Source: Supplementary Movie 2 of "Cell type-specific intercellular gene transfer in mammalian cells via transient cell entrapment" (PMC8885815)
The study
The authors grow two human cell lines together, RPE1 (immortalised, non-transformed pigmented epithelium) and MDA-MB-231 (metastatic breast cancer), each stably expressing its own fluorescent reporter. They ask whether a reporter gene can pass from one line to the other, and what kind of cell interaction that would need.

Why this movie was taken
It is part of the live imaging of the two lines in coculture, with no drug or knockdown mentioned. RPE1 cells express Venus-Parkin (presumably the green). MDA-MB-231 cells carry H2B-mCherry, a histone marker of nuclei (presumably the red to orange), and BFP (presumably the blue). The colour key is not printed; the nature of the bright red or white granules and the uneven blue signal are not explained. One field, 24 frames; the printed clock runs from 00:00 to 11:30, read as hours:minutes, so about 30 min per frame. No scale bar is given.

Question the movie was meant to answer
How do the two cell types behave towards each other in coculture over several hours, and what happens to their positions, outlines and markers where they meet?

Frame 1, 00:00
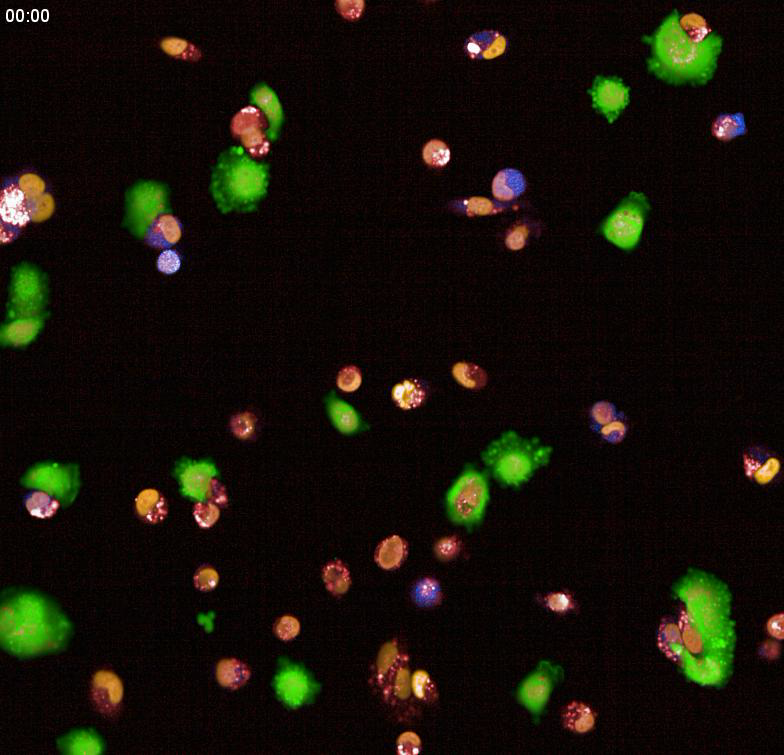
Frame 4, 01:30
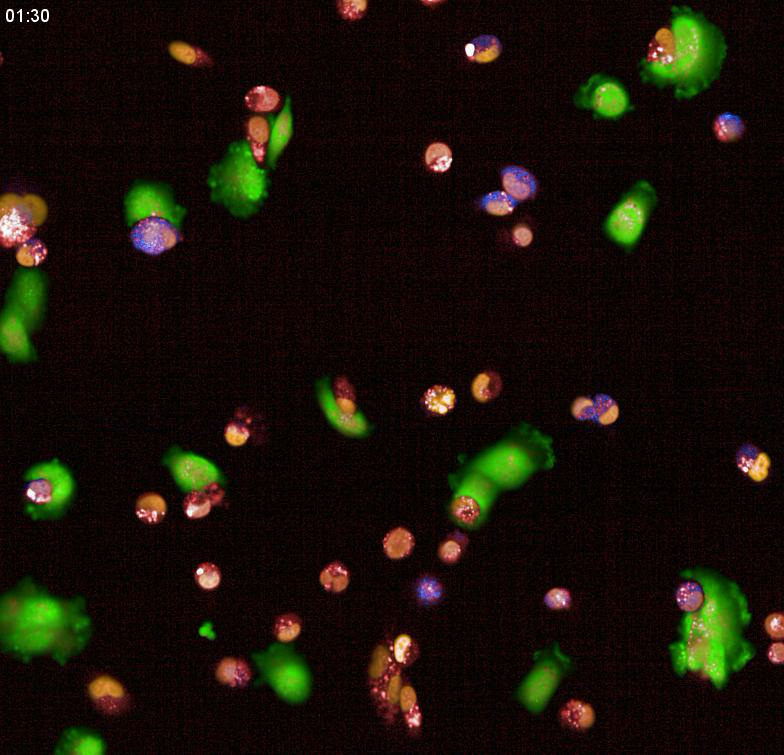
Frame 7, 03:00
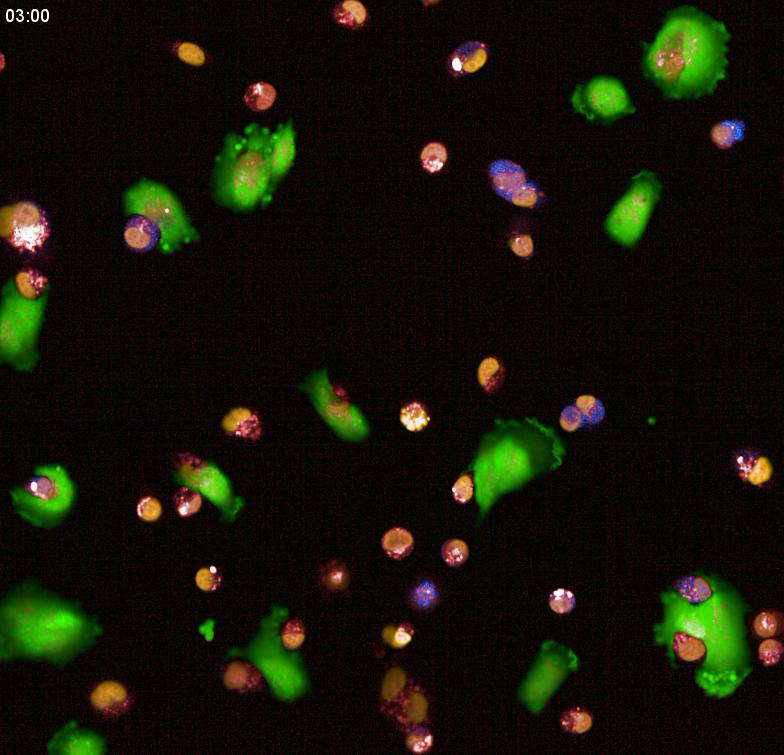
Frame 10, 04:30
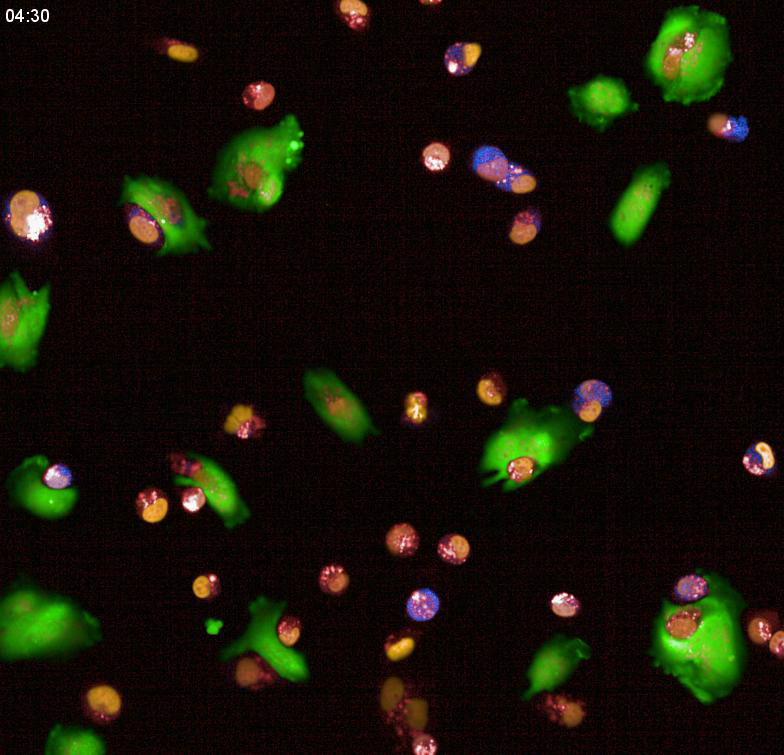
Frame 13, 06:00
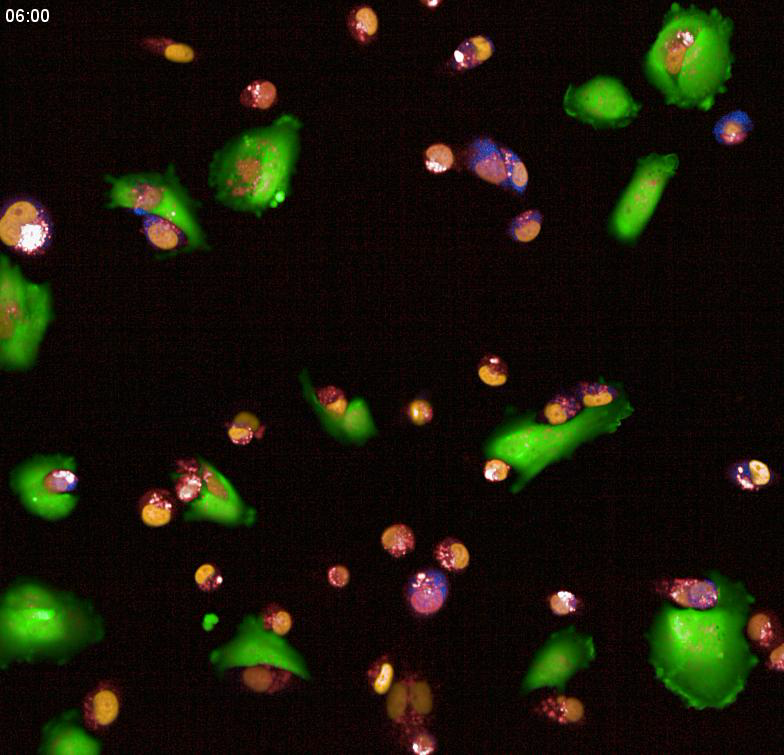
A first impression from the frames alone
Released cancer cells stay beside the same RPE1 cell and are often covered again: durable pairing under reversible enclosure. Frames: after uncovering, the apparent same guest usually remains at the host's rim. The uppermost pair goes from covered to rim (09:00) to surrounded (11:30). The tailed pair goes from covered to outside (10:00) to re-covered (11:00). The lower-right pair is ringed, at the rim, then ringed again. The left guest crosses its host from edge to edge without leaving. Inference: enclosure may be one phase of a lasting adhesive partnership, so the quantity relevant to reporter exchange could be total contact time and number of re-entries, not completed engulfment. Alternative: isolated cancer cells here move little, so they may simply fail to get away. Identity across 30 min gaps is inferred.

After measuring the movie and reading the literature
Some cancer cells are covered again and again
In 2 of 8 pairs followed, a breast cancer cell that slipped out from a normal epithelial cell was surrounded again by the same cell, but in 7 of 8 pairs staying together was no more than slow-moving neighbours would show by chance.

What cannot be tested comes first: whether pairs are held by adhesion needs blockade, a membrane dye and faster imaging. The one test available, chance residence by slow neighbours, came out against a special bond in 7 of 8 guests.

What is seen: of eight cancer cells followed, two are surrounded again by the same RPE1 cell. The elongated host left of centre covers its only neighbour by 03:30, lies beside it at 05:30-07:00, covers it again from 07:30, releases it by 10:00 and covers it once more at 11:00. The green-ring index follows this (about 0.9, 0.5, 0.8, 0.4, 0.9), though the middle round only just reaches the threshold. The left crescent-shaped host re-surrounds its guest once as the guest crosses it; this guest ends outside. The central guest is also covered a second time, but two overlapping RPE1 cells hide which is the host, and it finally leaves. In the uppermost and lower-right pairs the return is partial, and three guests show none by the index. Another cancer cell departs for good and one comes to lie between two hosts. The first reader's account is therefore right in part and somewhat selective.

Why pairs last is not settled. Cancer cells away from RPE1 barely move: 4.6 px per half hour, 17 px rms in eight hours. Virtual cells with those steps, set among the real host outlines, stay in contact 70-100% of the time in seven of eight cases. Against this, the central guest kept up with its host beyond chance (0.83 against 0.10), the tailed guest was re-covered slightly more than chance, and guests move about twice as much as other cancer cells, so pushing or coupling is plausible. Against adhesion, the left and lower-right guests were enclosed less than a motionless cell would be. Hosts shape themselves around guests, which weakens the null. A HeLa nucleus stays next to RPE1 for a day with no enclosure seen, and Movie 1 shows one enclosure without re-entry.

The source paper already calls entrapment transient, dynamic and reversible, shows entry and exit in Fig. 1g and prints a lasting pair from this movie in Fig. S4d. Escape of a living inner cell is known from entosis. What is left is modest: repeated rounds in the same pair, two of eight, one field. Cause and relevance to reporter transfer are untested; no transfer is measured here.

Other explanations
1. Lasting adhesive partnership (the reader's view), about 20%. For: contact in 21-24 of 24 frames in all eight guests; central guest follows a displacing host; guests more mobile than unattached cells yet stay. Against: residence matches proximity in 7 of 8; left and LRa are enclosed less than a motionless cell at the same spot would be (0.27 vs 0.80; 0.22 vs 0.89); cells leave or bridge two hosts. No adhesion marker or tether seen; untested.
2. Active burrowing by the cancer cell, about 25% as a contributor (not exclusive of the others). For: moves of 35-45 px in 30 min by the uppermost guest; left guest crosses its host. Against: the tailed host visibly wraps and unwraps; the paper finds ROCK needed in the recipient, not the donor.
3. Mistaken identity across 30-min gaps: <10% for tailed and left (no other cancer cell near), about 40% for which host holds the central guest, about 20% for small-host guests.
4. Overlap or focus artefact, <10% for the tailed cycle: nucleus colour, granules and host outline change together.

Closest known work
Nearest: PMC8885815 (opened): same movie; reversible entrapment, entry and exit, one lasting pair printed. Left as new: only that the same pair can go through more than one round (2 of 8). PMC7563411 (opened by keyword passages): entosis review; a live inner cell can escape its host; passages read do not mention re-entry; cadherin-based, while this donor is said to lack E-cadherin. PMC4221723 (opened by keyword passages): MDA-MB-231 with MDCK in 3D; repeated contacts, one sphere at a time; reverse geometry (cancer cells surround epithelium). Abstract only: PMC6494422 (emperipolesis with tethering and live transit), PMC3933692 (transcellular invasion), PMC13273321 (adhesion tunes cell-on-cell migration). None of seven searches returned a paper on same-pair re-entry; this is a limited search.

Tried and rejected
Template tracking lost several guests under green; replaced by hand readings. A first contact null was invalid because the green mask also caught mCherry nuclei (distance 0 for free cells); rebuilt with a green/red ratio and size filter, after which 11 of 14 comparison cells never touch a host and none is ever 'enclosed'. A check's null values are not used. The rebuilt index under-reads strongly covered nuclei (holes in the mask), so it may miss rounds in the UL and small pairs. The enclosure null is no support for re-entry in general: chance of as much enclosed time is 0.70-0.99 for left and LRa, and the uppermost, LRb, small and UL guests have none after release.

